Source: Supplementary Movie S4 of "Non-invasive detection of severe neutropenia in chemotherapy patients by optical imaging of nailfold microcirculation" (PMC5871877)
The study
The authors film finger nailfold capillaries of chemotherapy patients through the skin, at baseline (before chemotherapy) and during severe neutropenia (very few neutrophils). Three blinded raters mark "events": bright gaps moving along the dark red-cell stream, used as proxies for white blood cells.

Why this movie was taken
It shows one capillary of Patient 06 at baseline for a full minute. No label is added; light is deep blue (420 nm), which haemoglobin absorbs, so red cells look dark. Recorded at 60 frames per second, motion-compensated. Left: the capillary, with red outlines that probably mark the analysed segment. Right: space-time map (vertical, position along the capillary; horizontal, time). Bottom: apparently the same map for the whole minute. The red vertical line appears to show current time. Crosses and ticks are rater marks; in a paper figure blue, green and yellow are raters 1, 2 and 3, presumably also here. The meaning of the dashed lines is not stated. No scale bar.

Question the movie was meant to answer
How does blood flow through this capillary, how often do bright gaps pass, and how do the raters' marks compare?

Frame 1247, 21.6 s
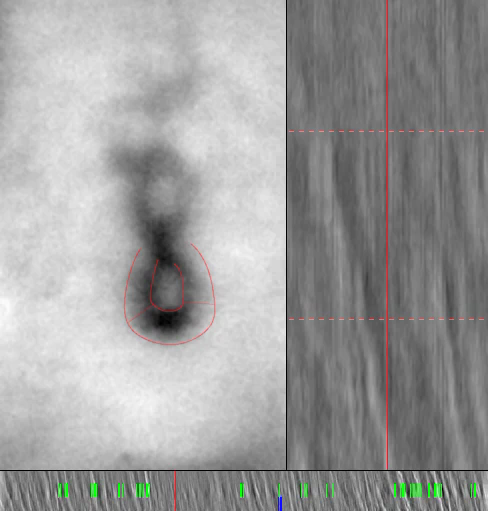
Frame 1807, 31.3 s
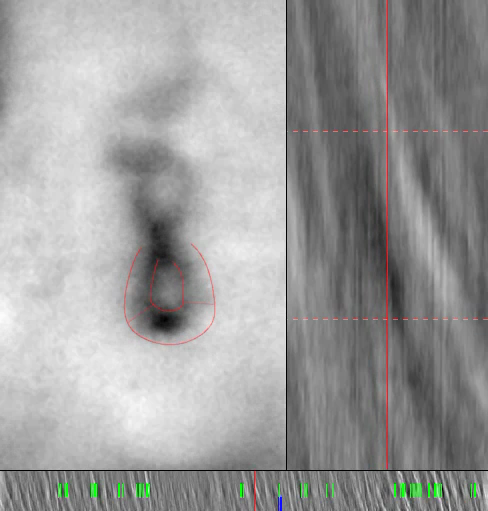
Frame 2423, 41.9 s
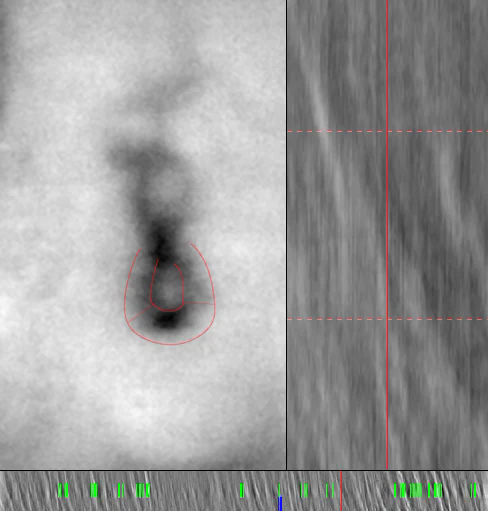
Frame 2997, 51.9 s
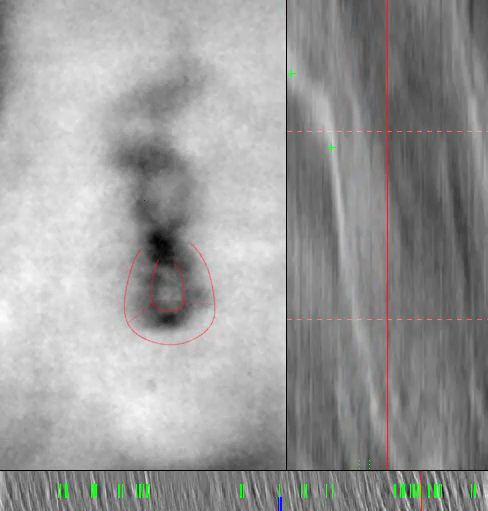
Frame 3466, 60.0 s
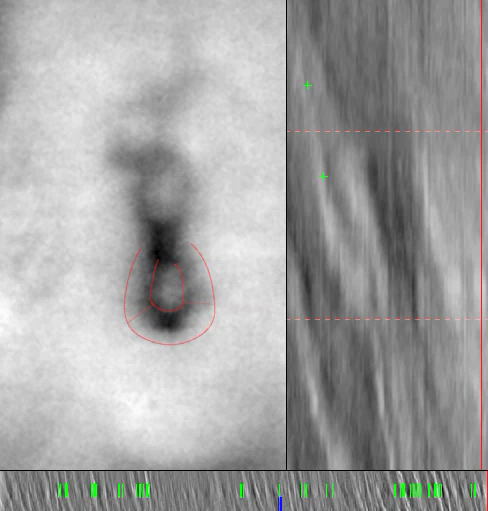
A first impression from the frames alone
Two bright gaps creep toward the apex and then accelerate abruptly. Seen: both traces run shallow before the upper dashed line and then kink to a several-fold steeper slope; later slowing is more gradual. Notes 9 records that a fainter gap ahead accelerated at the same moment near 49.45 s, and that the two kinks lie at somewhat different positions. Inference: simultaneous acceleration of separated blood favours a pressure surge. A stiff cell holding back the whole single-file column and then slipping free would also accelerate everything ahead of it, so synchrony alone does not exclude temporary plugging. The sparse blood following the second gap argues against a red-cell queue there.

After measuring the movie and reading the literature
Blood gaps speed up with the heartbeat
Two bright gaps that seem to creep and then spring free in a fingertip capillary are most likely just carried by blood that slows and surges about once a second, very probably with the heartbeat, whether or not a conspicuous gap is in view.

In a fingertip capillary of a chemotherapy patient, two bright gaps creep towards the loop's bend and then shoot round it. The first reader asked whether a pressure surge, or a white cell plugging and slipping free, was responsible. What could not be tested comes first: the movie has no ECG or finger pulse, no neighbouring capillary is resolved, and background brightness gave no clear pulse at the same rate. That the rhythm described below is the heartbeat is therefore an inference.

The observation is correct. The first gap goes from about 100 to 450 and then 750 display px/s near 49.43 s, the second from about 150 to 890 near 51.34 s. The speed-ups lie about 70 map rows apart, which argues against a fixed narrowing or fold.

I rebuilt the full space-time map and measured the speed of the whole column. It oscillates at 1.06 Hz, with a harmonic, in the entry limb, bend and exit limb, in near-identical phase. Scrambling the map rows abolishes the rhythm, and none of 300 block shuffles approaches it. Each cycle rises steeply and falls slowly, as the gap tracks do.

The decisive test is whether surges need gaps. Timing each cycle from the bend and exit limb only, the entry limb speeds up in 55 of 59 cycles: 15 of 15 with a rater mark nearby and 40 of 44 without. Timing shifted by a quarter or half cycle gives 8 of 60. Since unmarked does not mean gap-free, I also ranked cycles by their brightest streak: 19 of 19 in the dimmest third speed up, and the ratio does not grow with brightness. The two target cycles rank 16th and 19th of 59. Surges of this size without conspicuous gaps are what the first reader named as refuting plugging. The pressure-surge half of the interpretation stands, as a recurring pulse.

Some numbers go the other way. Four entry-limb cycles did not speed up. The tracked gaps jump 4-7 fold, more than the column average of 2-3 fold. Entry-limb ratios are slightly higher in marked cycles (2.41 against 2.12), though the exit limb shows the reverse. A small drag from the cell is not excluded.

Movie S3 pulses at its own rate, 1.51 Hz, so this is seen in two capillaries; S1 and S2 could not be tested. I found no mention of pulsation in the source paper or supplement, though Fig. 5e shows a similarly bent track. Heartbeat-modulated red-cell speed in nail capillaries, with ECG, was published in 2017 (PMC5643323). The finding is real but already known.

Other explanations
1. Temporary plugging by a stiff white cell that slips free (about 3% as main cause). For: raters called both gaps events; abrupt synchronous release fits; ridge jumps exceed the column average; entry ratio is slightly higher in marked cycles (2.41 v 2.12). Against: 40/44 unmarked and 19/19 dimmest cycles speed up too, exit limb shows the opposite difference, and no correlation with gap brightness. A small added drag is not excluded.
2. Fixed narrowing, foreshortening or map-scale change at limb entry (about 1%). Against: kinks differ by ~70 rows, and other streaks cross those rows straight.
3. Motion, registration or playback artefact (about 1%). Against: peak lost when rows are permuted; S3 has a different frequency; no duplicated left-panel frames among those sampled.
4. One-off pressure surge (<1%). Against: it recurs in 55/59 cycles.

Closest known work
PMC5643323 (opened, passages; Sci Rep 2017): 200 fps video capillaroscopy of nail-bed capillaries with simultaneous ECG; red-cell speed strongly modulated at the heartbeat, in phase in most capillaries, and said to have been reported before. Same: pulsatile speed in single human nail capillaries. Differs: ECG and many capillaries there; here one capillary of a patient, bright gaps as tracers, no ECG. Left as new: nothing in kind, only that gap tracks in this movie bend accordingly.
PMC7763965 (opened, word search only): automated counting of such gaps; no hits for puls/heart/cardiac/velocity/accelerat.
PMC5871877 (source, opened by passages): gaps as white-cell proxies, no velocity analysis.
PMC5956308 (not opened): automated nailfold structure and flow measurement.

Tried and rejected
- Structure-tensor slopes: noisy, sections agreed poorly (r 0.11-0.31). Replaced by profile matching (a check failed with an index error).
- Marked/unmarked comparison with onsets fitted to the same trace (15/15 and 42/44): partly circular, replaced by the held-out test.
- Background brightness as independent pulse reference: no clear 1.06 Hz peak.
- Neighbouring capillaries: none resolved in S4; S1 judged too coarse by eye.
- Absolute speeds: no scale for S4.

